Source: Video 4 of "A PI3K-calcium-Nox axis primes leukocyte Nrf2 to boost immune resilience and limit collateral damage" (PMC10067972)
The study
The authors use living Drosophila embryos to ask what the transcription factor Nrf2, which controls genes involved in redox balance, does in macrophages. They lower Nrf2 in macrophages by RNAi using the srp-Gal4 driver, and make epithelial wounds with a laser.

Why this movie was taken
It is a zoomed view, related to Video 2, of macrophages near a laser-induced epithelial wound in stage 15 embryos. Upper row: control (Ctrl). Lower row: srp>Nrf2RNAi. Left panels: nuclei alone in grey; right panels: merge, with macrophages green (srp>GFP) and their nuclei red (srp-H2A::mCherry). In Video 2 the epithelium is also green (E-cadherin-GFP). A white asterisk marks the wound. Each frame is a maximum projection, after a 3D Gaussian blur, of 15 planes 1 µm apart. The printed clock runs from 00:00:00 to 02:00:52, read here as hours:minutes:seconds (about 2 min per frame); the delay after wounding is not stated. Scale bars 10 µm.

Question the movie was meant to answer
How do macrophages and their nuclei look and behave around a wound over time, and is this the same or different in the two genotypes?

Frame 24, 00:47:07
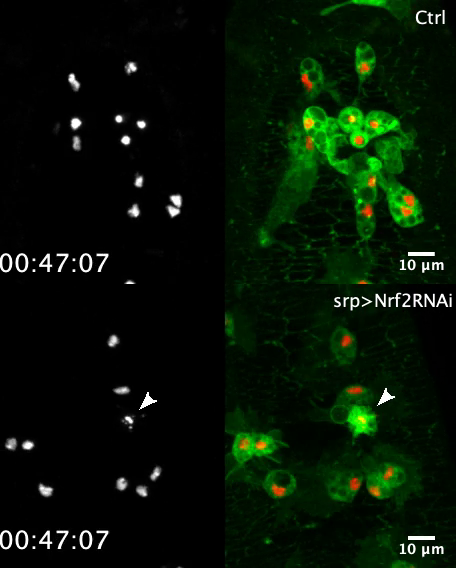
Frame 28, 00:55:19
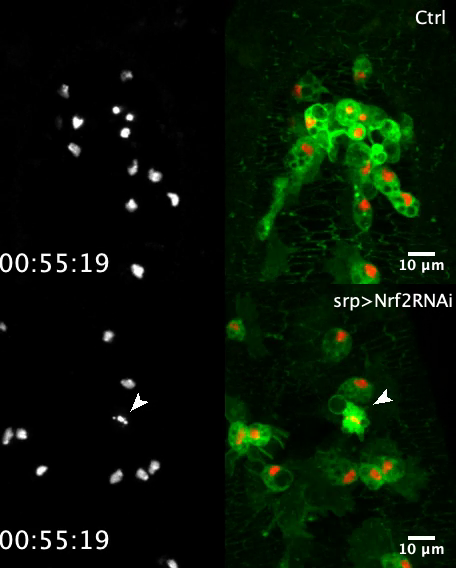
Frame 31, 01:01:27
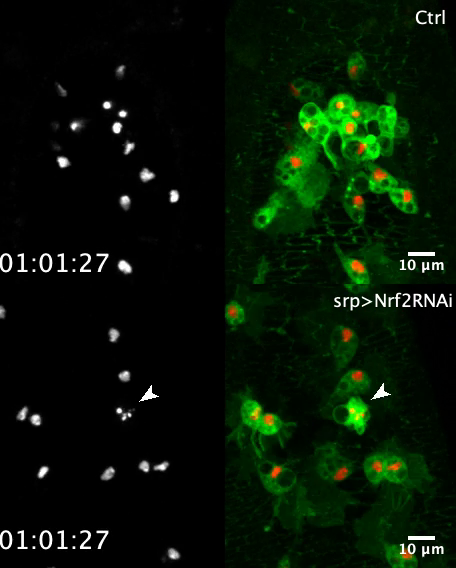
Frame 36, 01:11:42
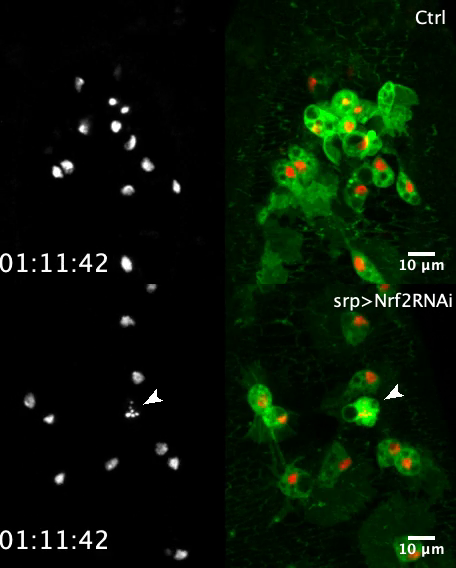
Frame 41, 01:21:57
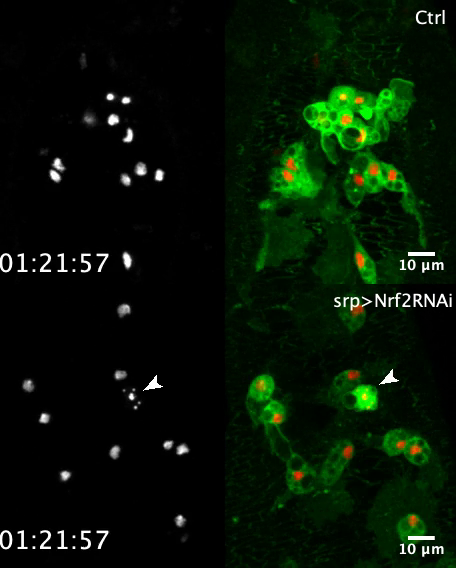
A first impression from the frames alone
A dense, very GFP-bright round body without its own nucleus forms at the control wound and persists for over an hour. Frames: the arched lamella brightens and gathers (about frames 21-24), ring-like folds appear beside it (26-29), and a compact, evenly GFP-filled body roughly 4-5 µm across then remains. It shifts through the group to lie beside the small nuclei and is still detectable at the end, without an H2A::mCherry signal of its own. The notes do not explain it. Inference: it could be a shed macrophage fragment, a GFP-rich apoptotic body held by a neighbour, or a contracted lobe of a living cell. Established: acidic phagosomes usually weaken GFP, so long brightness would suggest poor acidification if it were engulfed. It would then be a control counterpart of the persistent bright cell in the knockdown.

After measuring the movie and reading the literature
Bright nucleus-free ball among control wound macrophages
In one control fly embryo, one small, very bright ball with no visible nucleus appears on a macrophage lobe at a wound, shifts abruptly away from that lobe, and stays bright for about an hour; whether it is a shed piece of cell or still attached cannot be told from flattened images.

The decisive tests are missing. The movie is a maximum projection with no planes, no membrane or death marker and no second cell colour, so it cannot show whether the object is free, tethered or swallowed. It is also a single event: one body in one control embryo, since Video 2 shows the same embryo.

What is seen is solid. Macrophages close the control wound as a tight group, and among them a small ball appears that is near saturation in green. It is detected in 29 of 29 frames from 28 to 56 (57 min) and followed by eye to frame 60. It is about 4 µm across, almost circular at frames 45-48, and has no histone signal of its own (mean 0-7 for frames 28-50). Red that overlaps it at frames 54-57 belongs to a passing nucleus. It ends as a flattened lens, not a sphere.

It seems to come from a living lamella whose bright end becomes a lobe, then two ring-like lobes, one of which fills. The detector loses it at frames 23-27, so this link is by eye. Between frames 38 and 39 it shifts 5.6 µm and leaves the vacuolated lobe behind. Neighbouring nuclei move only about 1 µm, so this is not a stage jump; the distance to the lobe-side nucleus grows from 3.8 to 8.4 µm and to the nearest small nucleus falls from 9.7 to 5.7 µm.

Several measurements go against a hand-over. After the shift the ball holds as steady an offset to the lobe-side nucleus as before (1.16 against 1.15 µm) and no steadier to the small one (1.23 µm). Its dim surround is incomplete at frames 46-50 (53-61% of directions). Two other lobes in the group also lack nuclear signal, so that feature is ordinary here.

A loose piece of macrophage cytoplasm is my first choice (about 45%), barely ahead of a contracted lobe still joined to its cell (about 37%). Cause is untested. Poor acidification has no support, and the ball is not shown to be a counterpart of the dying knockdown cell, which keeps nuclear fragments.

The passages read and Figs 4, 5 and S3 do not report it; the authors' statement that controls show no nuclear fragmentation still stands. The nearest paper opened describes wound neutrophils budding off larger, histone-containing balloons in zebrafish. A histone-free macrophage version would be new, but only if detachment were proven.

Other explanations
1. Contracted lobe or retracted lamella still joined to a living macrophage by cytoplasm not visible in projection, about 37%. For: arises by gathering of a living lamella; nucleus-free lobes are common here (2 others); offset to the lobe-side nucleus is steady before and after the shift; deforms softly at the end. The shift could be recoil or a change of pose. Against: abrupt 5.6 µm separation and sharp sphere.
2. Small or dying macrophage with its nucleus outside the 15 planes or without H2A, about 10%. For: the knockdown's dying cell is similarly bright. Against: only about 4 µm; no nuclear fragments, which are plain in the knockdown.
3. Engulfed debris or an E-cadherin-GFP epithelial corpse, about 5%. Against: epithelial signal is dim and junctional; the ball forms on a macrophage lobe.
4. Projection overlap, autofluorescence or display artefact, about 3%. Against: 29 of 29 frames, green only, clean shift.

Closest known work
Nearest: PMC8298094 (opened): zebrafish pioneer neutrophils at wounds stretch, bud and throw off cytoplasmic balloons. Same: wound leukocyte, GFP cytoplasm, H2A marker. Differs: balloons contain DNA/histone, become PI-positive, lose green and are larger than neighbouring cell bodies; this ball has no H2A and stays bright at about 4 µm. Left as new, if detachment were proven: a histone-free, long-lasting macrophage piece in a fly embryo wound.
PMC11392819 (opened): fly embryo wound macrophages wrestle over and tear necrotic epithelial corpses; the target is not a macrophage.
PMC7612538 (opened): several fly macrophages clear one fragmenting apoptotic corpse; maximal acidification takes about 25 min; developmental.
PMC10952863 (review, opened): apoptotic bodies and corpse processing; no shed macrophage piece in the passages read.
PMC3365896 (abstract opening only): mouse lymph-node macrophage blebs acquired by lymphocytes in cell suspensions.
PMC6571464 (abstract opening only): macrophages eat dead macrophages.

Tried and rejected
- First tracker jumped at f39 to the vacuolated lobe and gave false nuclear signal; replaced.
- First nucleus test of the right-hand lobe took in other cells; repeated with a tighter box.
- Co-movement test: in a check one small-nucleus track duplicated another, so it was rerun; in a check the lobe-side ("source") track locked to a wrong nucleus, so only a check is used for that nucleus, and the small-nucleus track in a check merges with another from f48 and is used only to f47. The outcome does not favour transfer.
- GFP decay not measured (saturation).
- "Counterpart of the dying knockdown cell" not supported: that cell holds nuclear fragments throughout, this ball none.

